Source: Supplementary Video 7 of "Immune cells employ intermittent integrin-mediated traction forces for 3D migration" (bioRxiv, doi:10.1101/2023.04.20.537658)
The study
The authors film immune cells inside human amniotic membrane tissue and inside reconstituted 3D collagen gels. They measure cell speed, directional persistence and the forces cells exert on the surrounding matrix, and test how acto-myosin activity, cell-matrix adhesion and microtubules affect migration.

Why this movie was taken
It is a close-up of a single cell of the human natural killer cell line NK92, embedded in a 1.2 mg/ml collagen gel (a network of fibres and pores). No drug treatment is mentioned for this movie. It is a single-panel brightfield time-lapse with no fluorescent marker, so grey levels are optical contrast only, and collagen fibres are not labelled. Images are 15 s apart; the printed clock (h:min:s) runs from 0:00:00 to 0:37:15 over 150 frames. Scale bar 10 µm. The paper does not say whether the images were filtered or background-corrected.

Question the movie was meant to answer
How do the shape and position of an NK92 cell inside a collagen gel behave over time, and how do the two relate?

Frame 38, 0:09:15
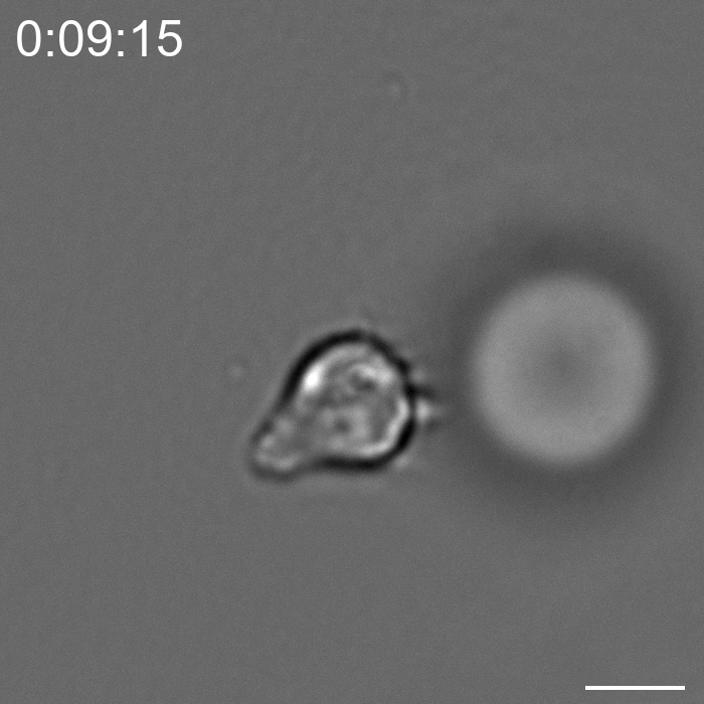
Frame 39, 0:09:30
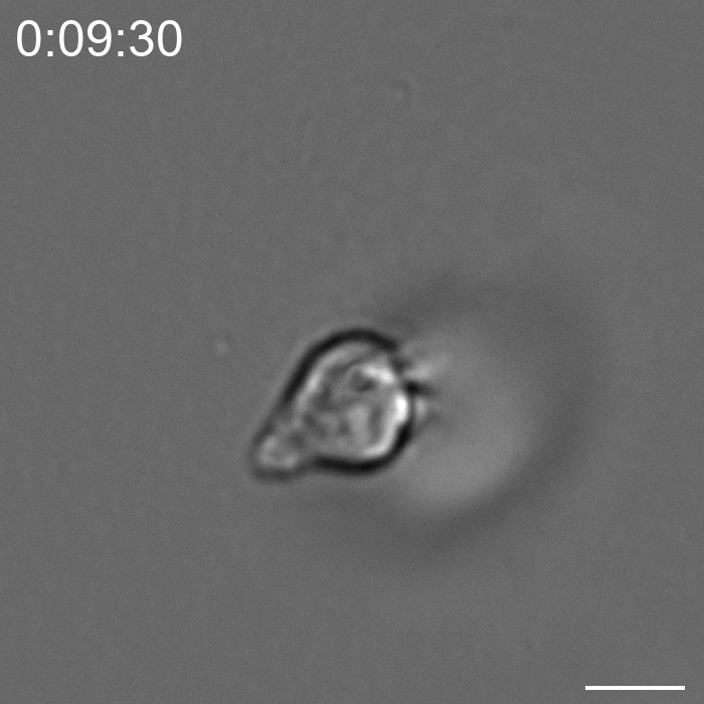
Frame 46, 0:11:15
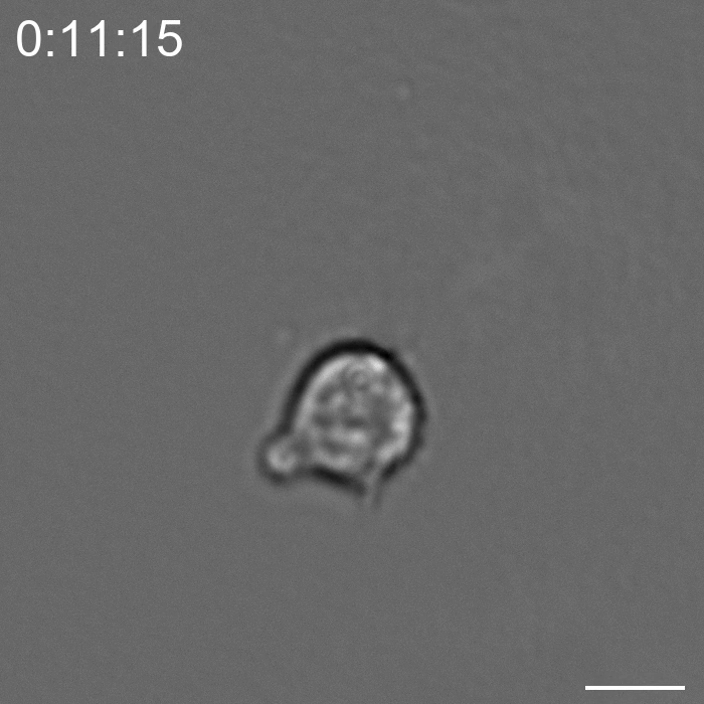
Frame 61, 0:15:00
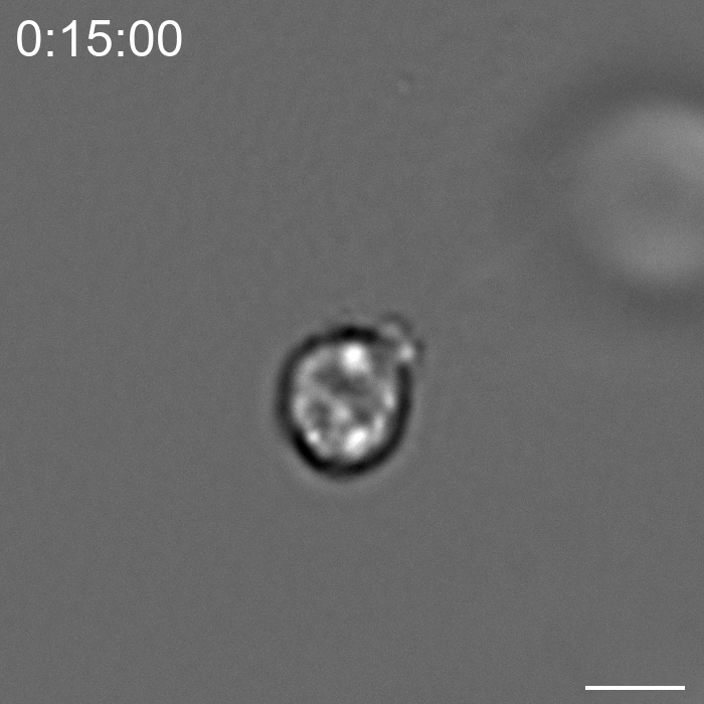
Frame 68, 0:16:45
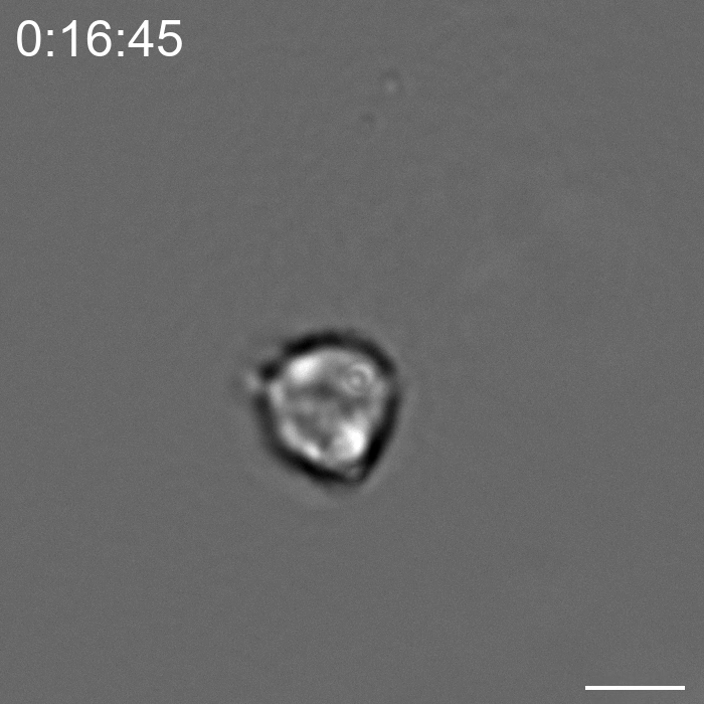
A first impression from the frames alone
One gel site takes a probing process, then a failed lobe, then the tail of the departing cell. Seen: the thin process of 0:05:15-0:07:15, the lobe of 0:08:15-0:13:00 and the lobe/tail tip at 0:24:45-0:26:00 all end within roughly 1-2 µm of the same place in the image. At 0:23:15-0:24:15 the last process pointed elsewhere, and by 0:24:45 its tip had swung into this old site. Notes and summary treat these extensions as separate events. Inference: a fixed pore or adhesive fibre cluster may capture extensions repeatedly. A site that fails as a front could then serve as the rear anchor, so that local matrix, and not only internal polarity, sets the front-rear axis. Chance reuse is possible in one cell with many protrusions.

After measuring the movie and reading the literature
Departing cell's tail briefly revisits an old site
In one cell stuck in collagen, the tail swung during escape onto a spot where the cell had earlier pushed out, stayed about a minute and left, and this single event cannot be told apart from chance.

What could not be tested comes first: collagen is not visible in this movie, depth and drift are unknown, and there is one cell. The claim that the gel sets where the rear forms is therefore untested. What can be measured is where tips go.

A natural killer cell sits nearly still in a collagen gel for 25 min, throws out short extensions on many sides, then squeezes out to the upper right. The first reader noticed that a thin process, a later lobe and finally the tail all end at the same lower-left spot.

The coincidence is there. Process and lobe tips have medians 1.8 µm apart, and at frames 100-104 the tail tip is 0.6-1.3 µm from the nearer of them. Two qualifications weaken it.

First, these are not three independent uses. The process shrinks out of focus at frames 30-32, a remnant remains, and the lobe grows there by frames 33-34. One active region of the cell could make both. The tail is the only clearly separate return: one event.

Second, the return is short and part of a sweep. The future tail begins as a bulge at the bottom, turns towards the lower left over several minutes, jumps 4.4 µm into the old site, hardly moves for five frames, and is back out by frames 107-108. It then holds longer elsewhere: over frames 107-114 the tip moves 2.3 µm while the body moves 7.1 µm.

Earlier tips had come within 1.5 µm of 74% of the perimeter. Rotating the tail track around the cell gives as long a dwell at this site in 10-12% of orientations, and at any of three long-lived sites in 19-28%. That neither proves nor excludes a site effect.

Background texture rises at the exit front (ratio to reference 1.21 to 1.55) but not beside the old site (0.96-1.01); this is weak, as the front ratio is already raised before exit. In Video 5 one tail does stay put for about 7-8 min and nearby collagen signal rises from 75 to 87, but where the cell body had been. Video 8 shows no narrow tail returning to an old lobe, though it is a poor test.

The authors draw both the 10-min lobe and the 25-26-min tail in Fig. 4j without comment; their point is the constriction. Recurrent pseudopod positions and retraction of losing protrusions are known. I judge a brief chance revisit by a swinging tail most likely (about 65%), with gel capture and internal memory about 15% each.

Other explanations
(1) A fixed pore or adhesive fibre cluster captures extensions and serves as rear anchor, about 15%. For: coincidence within 2 µm and the brief hold. Against: the tip leaves within 1-1.5 min and holds longer elsewhere; background texture beside the site does not change during exit (site/reference 0.96-1.01 at frames 99-112), while the front rises (1.21 before exit, then 1.29, 1.42, 1.55). That test is weak: the front ratio is already 1.2 from frame 22 and is 1.27-1.32 in some later epochs; pixels next to the cell were masked; the view is 2D brightfield; and a static structure may have been subtracted (ghost of the old cell position).
(2) Internal memory of position: the cortex on that side stays protrusive or contractile, about 15%. For: process and lobe succeed each other in place; positional memory of pseudopods is reviewed in PMC7465517. Against: the later process began at the bottom, not at lower left.
(3) Projection or drift artefact, about 5%. For: the first process goes out of focus and drift is unmeasured. Against: the trapped cell's centre moved little.

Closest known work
Nearest: source preprint 10.1101/2023.04.20.537658 (opened; Figs 2, 3, 4): same cell and frames in Fig. 4j; differs in not commenting on the lower-left site.
PMC7465517 (opened in part): review; pseudopods recur near previous positions through internal memory. Same: site reuse. Differs: cell-frame memory, mainly at the front, no gel site or tail.
PMC7265309 (opened in part): dendritic cells put protrusions into several paths and retract all but one; protrusions that fail to retract entangle the cell. Differs: microchannels and pillars, no tail returning to a failed site.
PMC4848558 (opened in part): monocytes in loose and dense collagen, lobular mode in dense gel. No site reuse found in the passages read.
PMC12307229 (abstract only): confined leukocytes push pores open; front and centre, not rear.
PMC4643399 (abstract only): local collagen architecture sets adhesion stability and retraction.
What is left as new: one uncommented event, a tail tip passing an old protrusion site. None of the listings from seven searches describes reuse of a former protrusion site as tail anchor; the searches match titles and abstracts only.

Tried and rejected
Tests the capture claim needs that could not be run here: collagen imaging at the site, depth of the tips, drift, and reuse counts over many cells. Direct look for a fibre or pore at the site: nothing resolved, images appear background-corrected. Texture change as a pull indicator: front rises, site does not, but weak. Drift from background correlation and from a speck: unreliable. Process and lobe as independent events: not supported. Rotation null repeated with both site medians, two thresholds and without frame 105: 10-12% and 19-26%. First segmentation merged floating cells; replaced by a band-pass version. The tip detector fails in some frames (25, 31-33, 54-59, 105), checked by eye. Exit front at frame 100 lies 3.6 µm from the median of earlier upper-right probes, so exact reuse of the exit site is not claimed.

